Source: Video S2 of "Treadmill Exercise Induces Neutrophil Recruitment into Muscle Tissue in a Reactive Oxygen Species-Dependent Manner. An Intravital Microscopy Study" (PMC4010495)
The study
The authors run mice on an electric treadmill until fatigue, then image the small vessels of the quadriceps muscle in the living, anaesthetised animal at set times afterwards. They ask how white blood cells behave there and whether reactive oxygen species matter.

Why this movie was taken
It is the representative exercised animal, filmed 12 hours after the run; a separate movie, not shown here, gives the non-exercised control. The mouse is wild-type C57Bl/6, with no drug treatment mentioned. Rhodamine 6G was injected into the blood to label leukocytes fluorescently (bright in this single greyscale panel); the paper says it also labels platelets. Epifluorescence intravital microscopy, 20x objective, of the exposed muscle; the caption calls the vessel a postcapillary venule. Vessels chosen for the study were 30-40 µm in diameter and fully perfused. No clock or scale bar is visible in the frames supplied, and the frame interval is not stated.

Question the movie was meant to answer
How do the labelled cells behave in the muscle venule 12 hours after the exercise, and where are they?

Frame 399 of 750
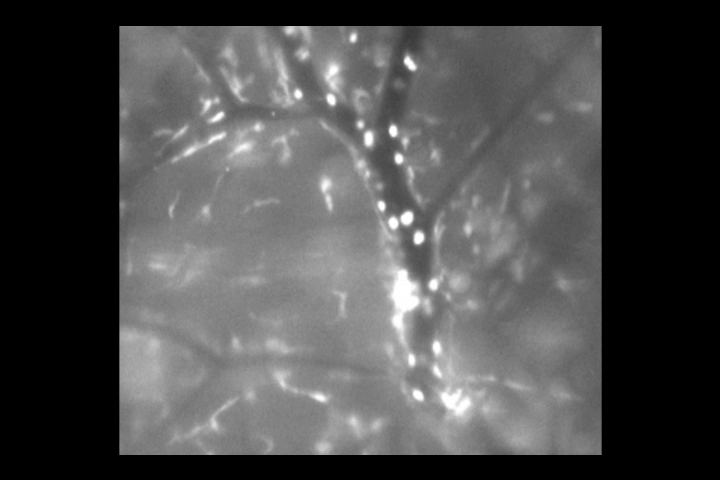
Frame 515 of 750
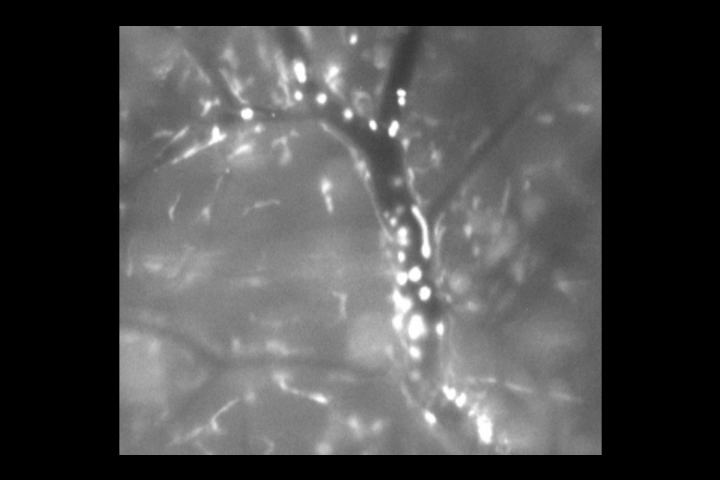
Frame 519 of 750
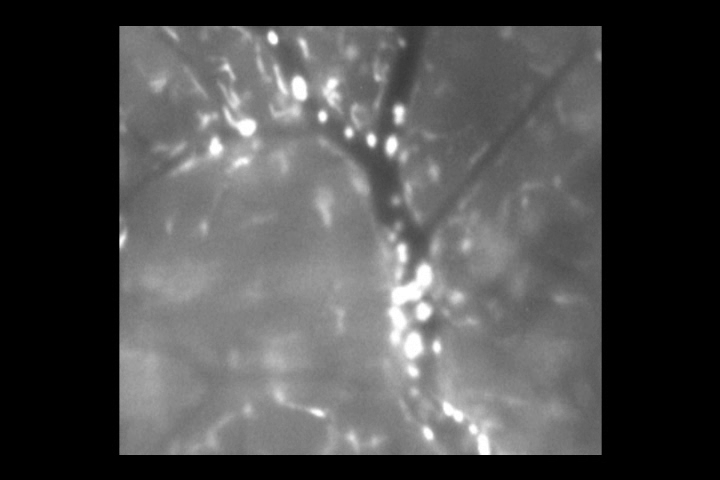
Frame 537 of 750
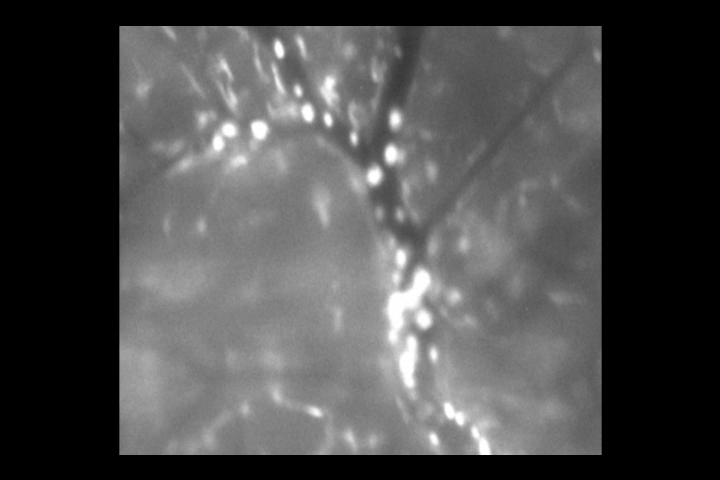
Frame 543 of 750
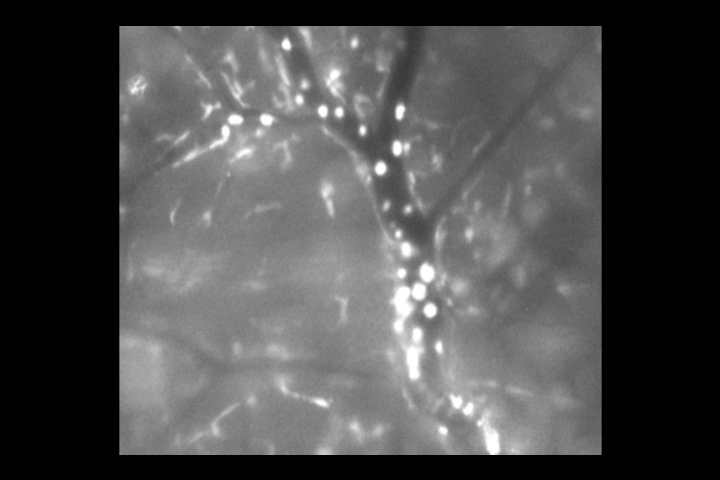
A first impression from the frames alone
A large body opens into two leukocytes that then roll as a spaced pair. At frame 300 one oversized labelled body sits in the upper trunk. At 321 it is two touching cells and by 364 the two are about two cell diameters apart. From 364 to 513 they travel several diameters with little change in spacing, and two more cells on the left wall fall in beside them from about 399. Independent rollers normally drift apart because their bond numbers fluctuate separately. A steady gap suggests either a link (an unseen membrane tether, or hydrodynamic or platelet coupling) or a wall so uniform in selectin density that it sets one pace. Overlap of two cells that arrived separately would explain the splitting but not the steady gap.

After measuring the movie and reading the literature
Rolling white cell joined by passing cell, then separates
In a muscle venule 12 hours after exercise, the 'large body' forms when a white cell carried by the blood stops at a slowly rolling one; the two then separate and roll about as steadily as other pairs nearby, with no sign of a rigid link.

One test limits what can be said about cause. Rollers are so dense that 54-80% of the nearby lumen lay within 14 px of one before each capture-like event. Whether a roller or the adjoining wall stops a passing cell cannot be decided here.

The first reader saw one large body open into two leukocytes that then rolled as a spaced pair. That sequence is real for this one pair. The proposed special coupling is not supported, and frames not supplied to that reader show how the body formed.

Before frame 287 there is one ordinary roller, which came down the right upstream branch. At 281-287 a second cell, drawn into a streak by its speed, comes down the same branch and ends at the roller. The saturated area rises from under 90 to 207 px and the intensity rises too. The outline then rotates, and by 321-337 there are two cells. The body is a meeting of two cells; division or fragmentation is ruled out.

After removal of tissue motion the gap averages 22.8 px, SD 3.9, over about 140 px of travel. It changes by 5.6 px rms over 64 frames, against a median of 5.4 px in 38 other moving pairs; 53% of those are as steady or steadier. A wider, less matched pool over the whole field gives 8.1 px, which would make this pair look somewhat steadier. The stop-and-go steps of the two cells are uncorrelated (-0.14), where a simulated locked partner gives 0.69-0.97. A rigid link would have been seen; a slack tether would not. The gap closes once both cells enter a raft.

Of four clear stops examined, three ended at a roller: 283-287; 177-181, where the newcomer then rolls about 20 px downstream; and 515-519, where an upstream roller lets go and smears onto the next cell. One, at 577-579, did not. These were chosen by eye. The control has almost no rollers and the confocal movies are too slow.

The passages and Figures 3, 4 and S1 of the source paper give counts and mRNA, not cell-cell capture. Capture of flowing neutrophils by rolling ones, followed by transfer to the surface, is established in vitro and reviewed. What is left is an example that looks like this known process, in an exercised muscle venule, with its cause untested.

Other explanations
(1) Membrane tether or rigid link. FOR: the gap stays near 23 px. AGAINST: step correlation -0.14 against 0.69-0.97 for a locked partner; the gap drifts between about 18 and 28 px and its stability is at the pool median. A slack tether is not excluded. About 0.05.

(2) Hydrodynamic or platelet coupling. Same evidence against; platelets not resolved. About 0.05.

(3) A wall that sets one pace for all. FOR: other pairs, such as A with a left-wall cell (4.7 px), are about as steady. AGAINST as a strict rule: B with the same left-wall cell changes by 15.5 px, A-C by 9.1, C-D by 7.3, E-F by 6.9. In weak form (similar slow speeds at neighbouring positions) it is the default.

(4) The wall, not the roller, stopped the second cell, which happened to lie beside or over the first. About as likely as a catch by the roller: 54% of the lumen just downstream was within 14 px of a roller. About 0.45.

(5) One cell dividing or fragmenting. Excluded by the visible arrival of the second cell.

(6) Defocus artefact. Breathing inflates the body at 309-315 and 329-335, but in-focus frames before 285 and after 337 show one and then two cells.

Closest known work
PMC5437312 (opened), nearest: in vitro, flowing neutrophils tether to and roll on neutrophils already rolling, through L-selectin-PSGL-1, then transfer to the surface and add to the rolling cells. The visible sequence is the same; it differs in being a flow chamber and in testing the molecule. It also says secondary tethers may matter more in vivo in larger venules, citing Kunkel 1998 and Eriksson 2001. PMC2193449 (Eriksson) was tried but is not in the open collection; known only from that citation.

PMC8113856 (opened): review describing secondary capture by rolling or arrested neutrophils and strings of rolling neutrophils. Differs in setting (sickle cell disease).

PMC4928115 (opened on a word search): tethers and slings of rolling neutrophils in a chamber; this movie gives no evidence for such a tether.

Left as new: only the setting, one quadriceps venule after treadmill running, with no mechanism shown.

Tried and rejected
Coincidence test: did not separate roller capture from chance, so that claim was lowered. The automatic search for appearances on bare wall in the same call failed its own positive control (it missed 577-579) and is not used as a count.

Automatic tracks swap identities where cells touch, so the pair was followed with hand-placed key frames and nearest detected peaks. The comparison pool still uses automatic tracks and its right-side filter is wider than the trunk, so it is only an approximate match. The streak finder gave 214 hits, mostly image-edge and motion artefacts; no capture rate is claimed. Possible captures at 269-273 and 657 stayed unclear, and the streak at 121-123 seems to pass the trunk rollers without stopping. Which of the two cells becomes the leader could not be decided. Several literature searches were uninformative.

